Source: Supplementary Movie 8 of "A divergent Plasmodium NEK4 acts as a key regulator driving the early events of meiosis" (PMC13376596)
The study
The authors film and image zygotes developing in culture after gametocyte activation and fertilisation, and compare parasites carrying GFP-tagged NEK4 with parasites lacking the nek4 gene. In Plasmodium, meiosis begins in the zygote, which later turns into an elongated, motile ookinete.

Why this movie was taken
It is the control overview, a field of many live PbNEK4-GFP zygotes at 4 h post-activation (hpa), to be set beside a matching movie of nek4 knockout zygotes. Blue is Hoechst, which stains DNA and so marks nuclei; the grey image, apparently transmitted light, shows the cells. No green GFP signal is evident in the two frames checked, although the line carries the tag. Single panel, 10 frames; the clock (min:s, counted from the start of observation at 4 hpa) runs from 00:00 to 01:30, so about 10 s apart if evenly spaced. Playback is 20 times real speed. Scale bar 5 µm.

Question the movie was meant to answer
Over a minute and a half, what, if anything, do the nuclei of control zygotes do, and does it differ from cell to cell?

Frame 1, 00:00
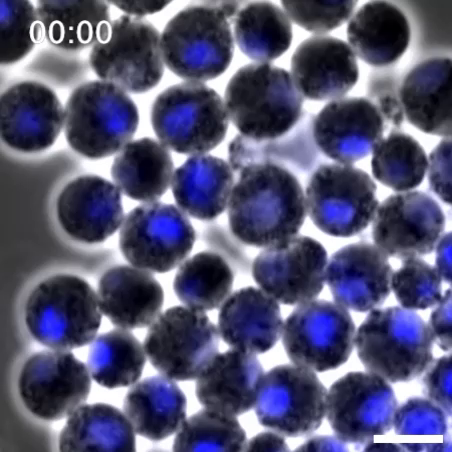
These are *Plasmodium berghei* zygotes, each formed when a male gamete fuses with a female gamete. From other work, the zygote replicates its combined genome to about four times the haploid content and enters meiosis without dividing the cell (PMC10499817), then grows a protrusion and becomes a motile ookinete. NEK4, a kinase made in the female line, is needed for zygote differentiation and meiosis (PMC11414920); here it is present as a GFP fusion, so this field sets the control behaviour for the knockout. In many eukaryotes, cytoskeletal forces acting through the nuclear envelope move meiotic prophase chromosomes and can turn the whole nucleus (PMC9140367), so the test is whether these nuclei move or deform within 90 seconds.

At 4 hpa the cells are still round, about 4 to 6 µm across, with no ookinete protrusion. Most with clear Hoechst signal hold one compact DNA mass, often against one side of the cell. None shows two well-separated nuclei, though one deep in the group has a fainter patch beside its main mass, possibly out-of-focus signal. Nuclear shape already varies: many are rounded, while a few are drawn out or wedge-shaped, which could reflect force on the nucleus or just its orientation. Staining varies too; faint cells may be unfertilised females, poorly stained or out of focus. A single frame cannot show whether any nucleus is moving.

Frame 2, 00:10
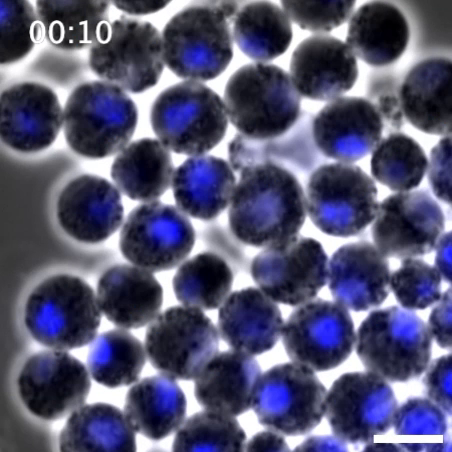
The nuclei are already moving and changing shape inside zygotes that otherwise stay put. The largest move is in the middle zygote of the row of three near the top of the group: its DNA slides about 0.7 µm around the inside of the cell and becomes broader and dimmer, while the cell outline barely moves. In a round, strongly stained zygote deeper in the group, the Hoechst mass shifts sideways by about 0.5 µm and its upright oval becomes broader. The larger zygote at the lower free edge of the group also shifts its DNA, by about 0.4 µm, and another near the top edge of the field moves its nucleus slightly. Neighbouring nuclei shift in different directions, which rules out stage drift as the main cause.

Combined displacement and reshaping in 10 s suggests that the nucleus is being pushed or pulled, probably by microtubules acting on its envelope, although nothing here labels them. Nuclear rotation or a roll of the cell could mimic part of this. Several other nuclei hardly change, including a brightly stained one at the border of the field beyond the free-edge zygotes, so the response differs between cells. One interval cannot show whether the motion persists or reverses, and no nucleus divides.

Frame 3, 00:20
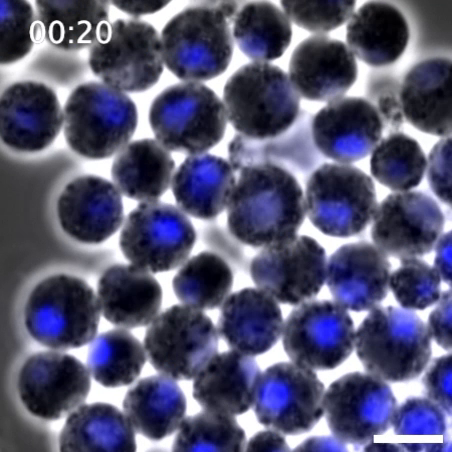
Nuclear movement continues into a second interval, so it is not a single twitch. In the small, strongly stained zygote beside the large pale one in the middle of the group, the brightest DNA shifts by about 0.4 µm toward one margin, while dimmer DNA trails across the cell behind it and the cell outline stays almost fixed. That uneven shift suggests a nucleus tilting or being drawn out by a local pull, probably from microtubules at its envelope, though part of the DNA rolling out of focus could look similar.

In the row near the top, the innermost zygote draws its DNA into a more angular wedge and shifts it by about 0.3 µm, and the outermost moves its DNA by a similar amount. The middle zygote, which made the largest move in the first interval, now changes much less, so activity in a single cell is uneven.

Meanwhile the large pale zygote's diffuse DNA and the compact nuclei near the lower free edge barely change, supporting cell-to-cell differences, perhaps because the zygotes are not synchronous. No nucleus divides, and no back-and-forth cycle is established yet.

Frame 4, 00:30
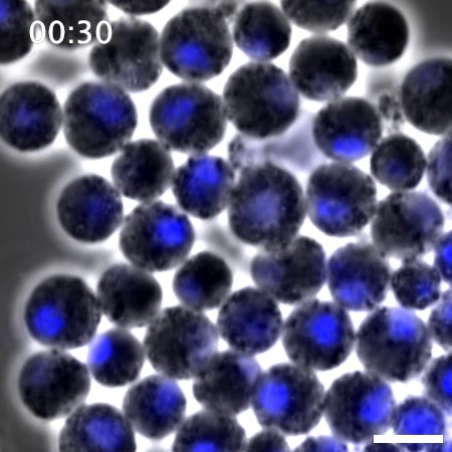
The nuclei keep moving through a third interval, which points to sustained or repeated force rather than one kick. In the zygote just inside the free edge whose DNA is off-centre, the nucleus slides about 0.3 to 0.4 µm toward the group's interior, while the cell barely moves. That is roughly 2 µm per minute net, a minimum at this sampling rate and probably too directed for simple diffusion of so large a body.

The largest change is in the zygote on the far side of the large pale one. Its DNA, a broad block lying along the margin, shifts by almost half a micrometre and gathers its brightest part at one end, leaving a fainter tail. Near the top, the innermost zygote of the row narrows its wedge to a slanted oval with almost no net shift. Such changes fit a deformable nucleus pulled from different sides, perhaps by microtubules, although tilt or focus could contribute.

The small, strongly stained zygote falls quiet, and the bright, compact nuclei at the free edge again hardly move, so activity differs between cells and over time. No nucleus divides, and no regular oscillation is evident.

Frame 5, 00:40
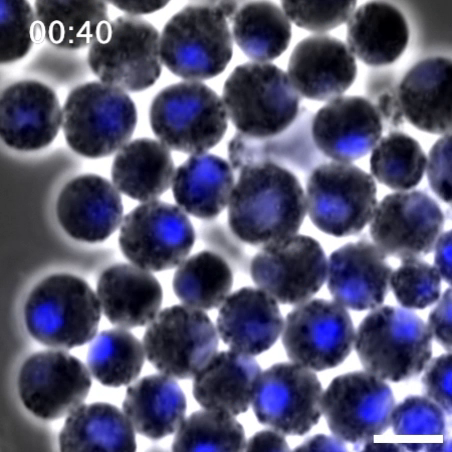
The nuclei are still being reshaped at 40 s, and at least one now changes form in both directions. In the innermost zygote of the row near the top, whose DNA had narrowed to a slanted oval, the mass spreads into a triangle, broad on one side and pointed into the cytoplasm. With its earlier wedge shape, this suggests that force on the nucleus is redirected or released and reapplied within seconds. Probably microtubules pull on more than one site of the envelope, although a tumbling, asymmetric nucleus could show similar outlines.

In the zygote beside it, the DNA moves about 0.6 µm from near the cell margin toward the middle and becomes more upright and dimmer, while the cell holds its place. This is the largest move of the interval. The DNA of the next zygote outward becomes more angular without shifting.

At the lower free edge, the larger zygote's DNA rounds up with a shift of about 0.2 µm and its smaller neighbour's crescent slides slightly along the margin. A brightly stained zygote beyond them, at the border of the field, and the small, strongly stained zygote hardly change, so activity remains cell-specific. No nucleus divides, and one reversal does not establish a regular oscillation.

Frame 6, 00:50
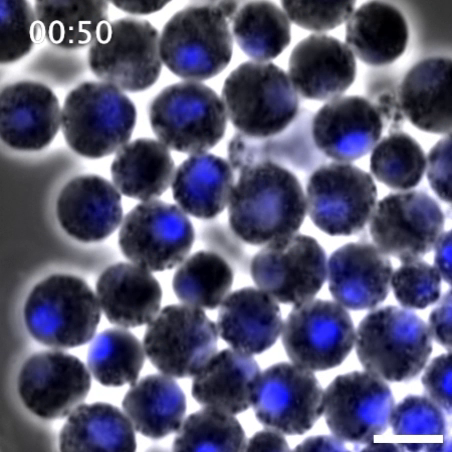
The nuclei go on changing at 50 s, and some of the shapes drawn out ten seconds ago are lost. In the innermost zygote of the row near the top, the DNA triangle loses most of its point and spreads into a broad, uneven oval lying crosswise, brighter at one end; its centre shifts by about 0.4 µm. In the outermost zygote of that row, the angular DNA becomes slightly rounder. The nucleus between them, which had moved toward the cell's middle, shifts back toward the margin by about 0.3 µm. Its cell barely moves.

Relaxation of corners fits transient pulls on the envelope, probably from microtubules, though tilting could also hide a point. The zygote beyond the large pale one flattens its DNA into a dimmer band, so part may have left focus.

The small, strongly stained zygote shifts its DNA a little after its quiet spell. At the lower free edge, the larger zygote's DNA moves by about 0.2 µm and becomes mottled, while its smaller neighbour's crescent stays in place. The brightly stained zygote at the border of the field does not change, and no nucleus divides.

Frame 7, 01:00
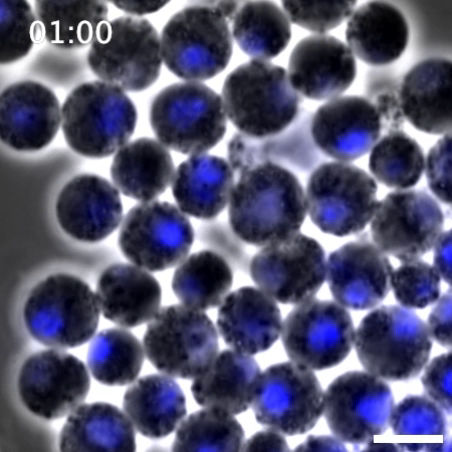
The nuclei keep switching between movement, deformation and recovery, and one that had gone quiet becomes active again. In the small, strongly stained zygote, the broad bright DNA mass narrows toward one margin, leaving a dim notch and fainter DNA behind. After its quiet spell from 30 to 40 s, this supports intermittent force. The zygote beyond the large pale one, whose DNA had flattened into a dim band, now shows a rounder, more compact mass about 0.35 µm away, so the flattening was reversible, whether by relaxation or by returning to focus.

In the zygote just inside the free edge, the nucleus moves about half a micrometre, mostly sideways past the margin and slightly toward the cell's middle, while the cell stays put. The larger free-edge zygote shifts its DNA by nearly 0.3 µm and gives it a lobed outline; its smaller neighbour's crescent moves only slightly, and the brightly stained zygote at the border of the field stays still.

Microtubule pulling remains a likely but unlabelled cause. Granules also rearrange in several weakly stained cells, so cytoplasmic motion or cell rolling may contribute. No nucleus divides.

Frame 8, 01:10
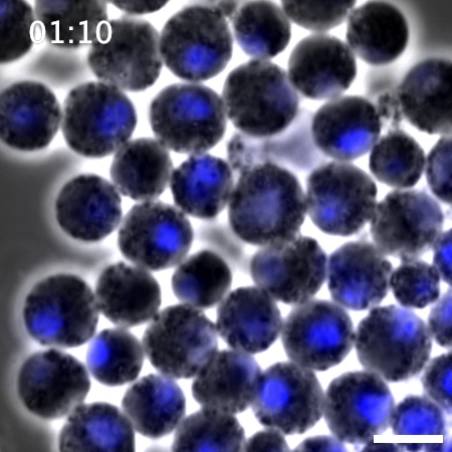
The nuclei keep moving and changing form at 70 s, most strongly in the innermost zygote of the row near the top of the group. There the slanted, uneven DNA mass gathers into a half-dome with a flat inner edge and shifts almost 0.6 µm toward the cell margin, while the cell stays put. This nucleus has now changed form repeatedly without settling. Its neighbour's upright, diffuse DNA becomes a better-defined slanted oval with little net shift, as expected if tension relaxes, although a return to focus would look similar. The outermost zygote of the row changes little.

The small, strongly stained zygote also reverses its last change: its narrowed bright DNA broadens again over the dim notch. Recovery within 10 s supports short-lived forces, probably from microtubules, though nuclear tumbling remains possible.

At the lower free edge, the larger zygote's DNA stays mottled and nearly in place, while its smaller neighbour's crescent slides back along the margin by about 0.2 µm, undoing part of its earlier drift. The brightly stained zygote at the border of the field is still, so activity differs between cells. No nucleus divides, and the reversals show no common rhythm.

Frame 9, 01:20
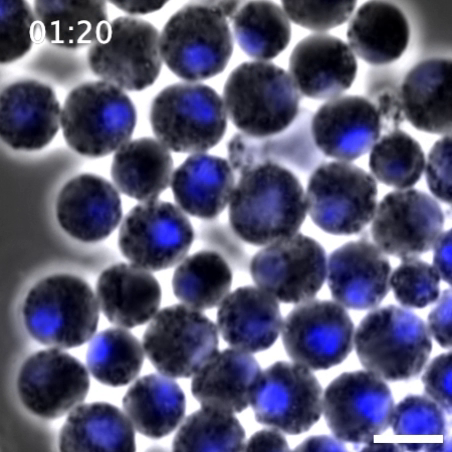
The nuclei are still being moved and reshaped at 80 s. In the middle zygote of the row near the top of the group, the DNA gathers into a compact, round and brighter mass and shifts about 0.2 µm toward the cell margin; the brightening fits both gathering of the DNA and a return to focus. In the innermost zygote, the half-dome of DNA becomes a slanted oval and moves about 0.4 µm sideways. Both cells stay almost fixed, so the motion is mostly internal.

Deeper in the group, one strongly stained nucleus broadens into a wedge and shifts by nearly 0.4 µm, while a neighbour's round DNA moves about 0.3 µm with little change of form. The small, strongly stained zygote has fallen quiet again. Neighbours therefore gather, stretch, shift or rest in the same 10 s, suggesting that each cell generates its own forces, probably through microtubules, although nuclear rotation or focus change could contribute.

At the lower free edge, both the larger zygote's DNA and its smaller neighbour's crescent shift by about 0.2 µm, whereas the brightly stained zygote at the border of the field stays still. No nucleus divides.

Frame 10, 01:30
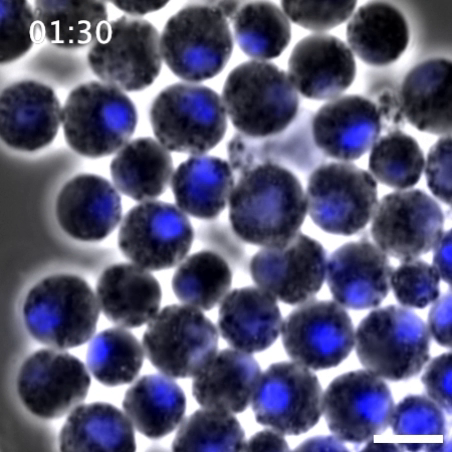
The nuclei are still being displaced and reshaped at the end of the record. In the zygote just inside the free edge, the DNA mass moves about 0.65 µm toward the cell margin, roughly 4 µm per minute, while the cell stays put. The next zygote out, at the free edge itself, shifts its dim DNA about 0.4 µm toward its inner margin, where it becomes brighter. The larger zygote at the lower free edge moves its DNA by about 0.3 µm as the mass becomes broader, dimmer and uneven, through deformation or partial loss of focus. Its smaller neighbour keeps its DNA crescent in place during this interval. The middle and innermost zygotes of the row near the top change less than before, consistent with intermittent forces.

An almost unstained cell near these zygotes loses a dark cleft as its contents rearrange, so cytoplasmic motion or rolling remains a possible contributor.

Across 90 s, many control nuclei move and deform irregularly without dividing, and activity differs between cells. Microtubule pulling during meiotic prophase is a plausible cause, but neither is labelled; whether the motion needs NEK4 requires comparison with the knockout.

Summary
Fertilised *P. berghei* zygotes replicate their DNA and enter meiosis without dividing the cell, as known from other work. At 4 hpa these control zygotes are still round, and in many of them the nucleus moves and changes shape, as if under changing forces. Motion is visible by 00:10 and continues to 01:30. DNA masses shift by up to about 0.7 µm in 10 s, stretch into wedges or lobes and round up again, while cell outlines stay almost fixed. In the row near the top, the middle zygote's nucleus moves about 0.9 µm by 00:30 and is back within about 0.2 µm of its starting place by 01:30. Its inner neighbour's nucleus instead makes a net move of about 1.7 µm. The small, strongly stained zygote alternates between activity (00:20, 01:00 to 01:10) and quiet (00:30 to 00:40, 01:20 to 01:30). A small zygote at the lower free edge keeps its DNA crescent against the margin, but the crescent slides about 0.4 µm along it by 00:50 and partly returns. A few brightly stained nuclei stay fixed throughout. No nucleus divides. Microtubules pulling on the nuclear envelope are a likely cause, but they are not labelled.

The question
Yes, nuclei in many control zygotes move and change shape repeatedly over 90 s, and they differ from cell to cell. The movie answers this part clearly. Comparing 00:00, 00:30, 01:10 and 01:30 shows the middle zygote of the top row leaving and nearly regaining its position, while a brightly stained zygote at the border of the field, beyond the free-edge pair, shifts by no more than about 0.06 µm in any interval. Neighbours move in different directions, so stage drift cannot explain it.

The mechanism is answered only partly: one focal plane every 10 s cannot fully separate pulling from nuclear rotation, focus change or cytoplasmic motion. In companion films, EB1-GFP at 2 hpa forms bright spots, often at one end of the nucleus, and DHC3-GFP, probably a dynein heavy chain, is concentrated at the nuclear edge at 5 hpa. Both make microtubule forces plausible. A microtubule array also forms inside the zygote nucleus by 2 to 4 h after fertilisation (PMC13439184), so deformation from within is another possibility.

The movie does not show meiotic stage or dependence on NEK4. In the matching knockout film, described as showing static nuclei, several nuclei also turn or slide. The median shift is about 0.12 µm per 10 s in 13 cells, against 0.16 µm in 17 strongly stained control cells. The ranges overlap, so two short single-plane films do not separate the lines by displacement alone.

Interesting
1. Some nuclei wander and return, while others drift further. This could mean an elastic tether in some cells and sustained pulling in others. Confidence is moderate, from few cells. Three-dimensional tracking every second, with labelled tubulin and a depolymerising drug, would test it.

2. The stillest nuclei are clearly stained, not faint: one mottled nucleus, one enlarged nucleus that nearly fills its cell, and one speckled nucleus in a small cell. In the mottled and speckled cases the cytoplasmic granules also stay almost fixed, whereas they rearrange in the active cells. These cells may be dying, arrested or unfertilised. Confidence is low, because two are cut by the border of the field or hidden by the scale bar. A fertilisation marker, viability dye and DNA measurement, followed by tracking the same cells to the ookinete stage, would sort them.

3. DNA sometimes surrounds dim gaps, as in the small, strongly stained zygote at 01:00 and the larger lower free-edge zygote at 01:10. These could be nucleoli or spaces between rearranging chromosomes. Confidence is low at this resolution. Live super-resolution imaging with nucleolar, nuclear-envelope and centromere markers would distinguish them.

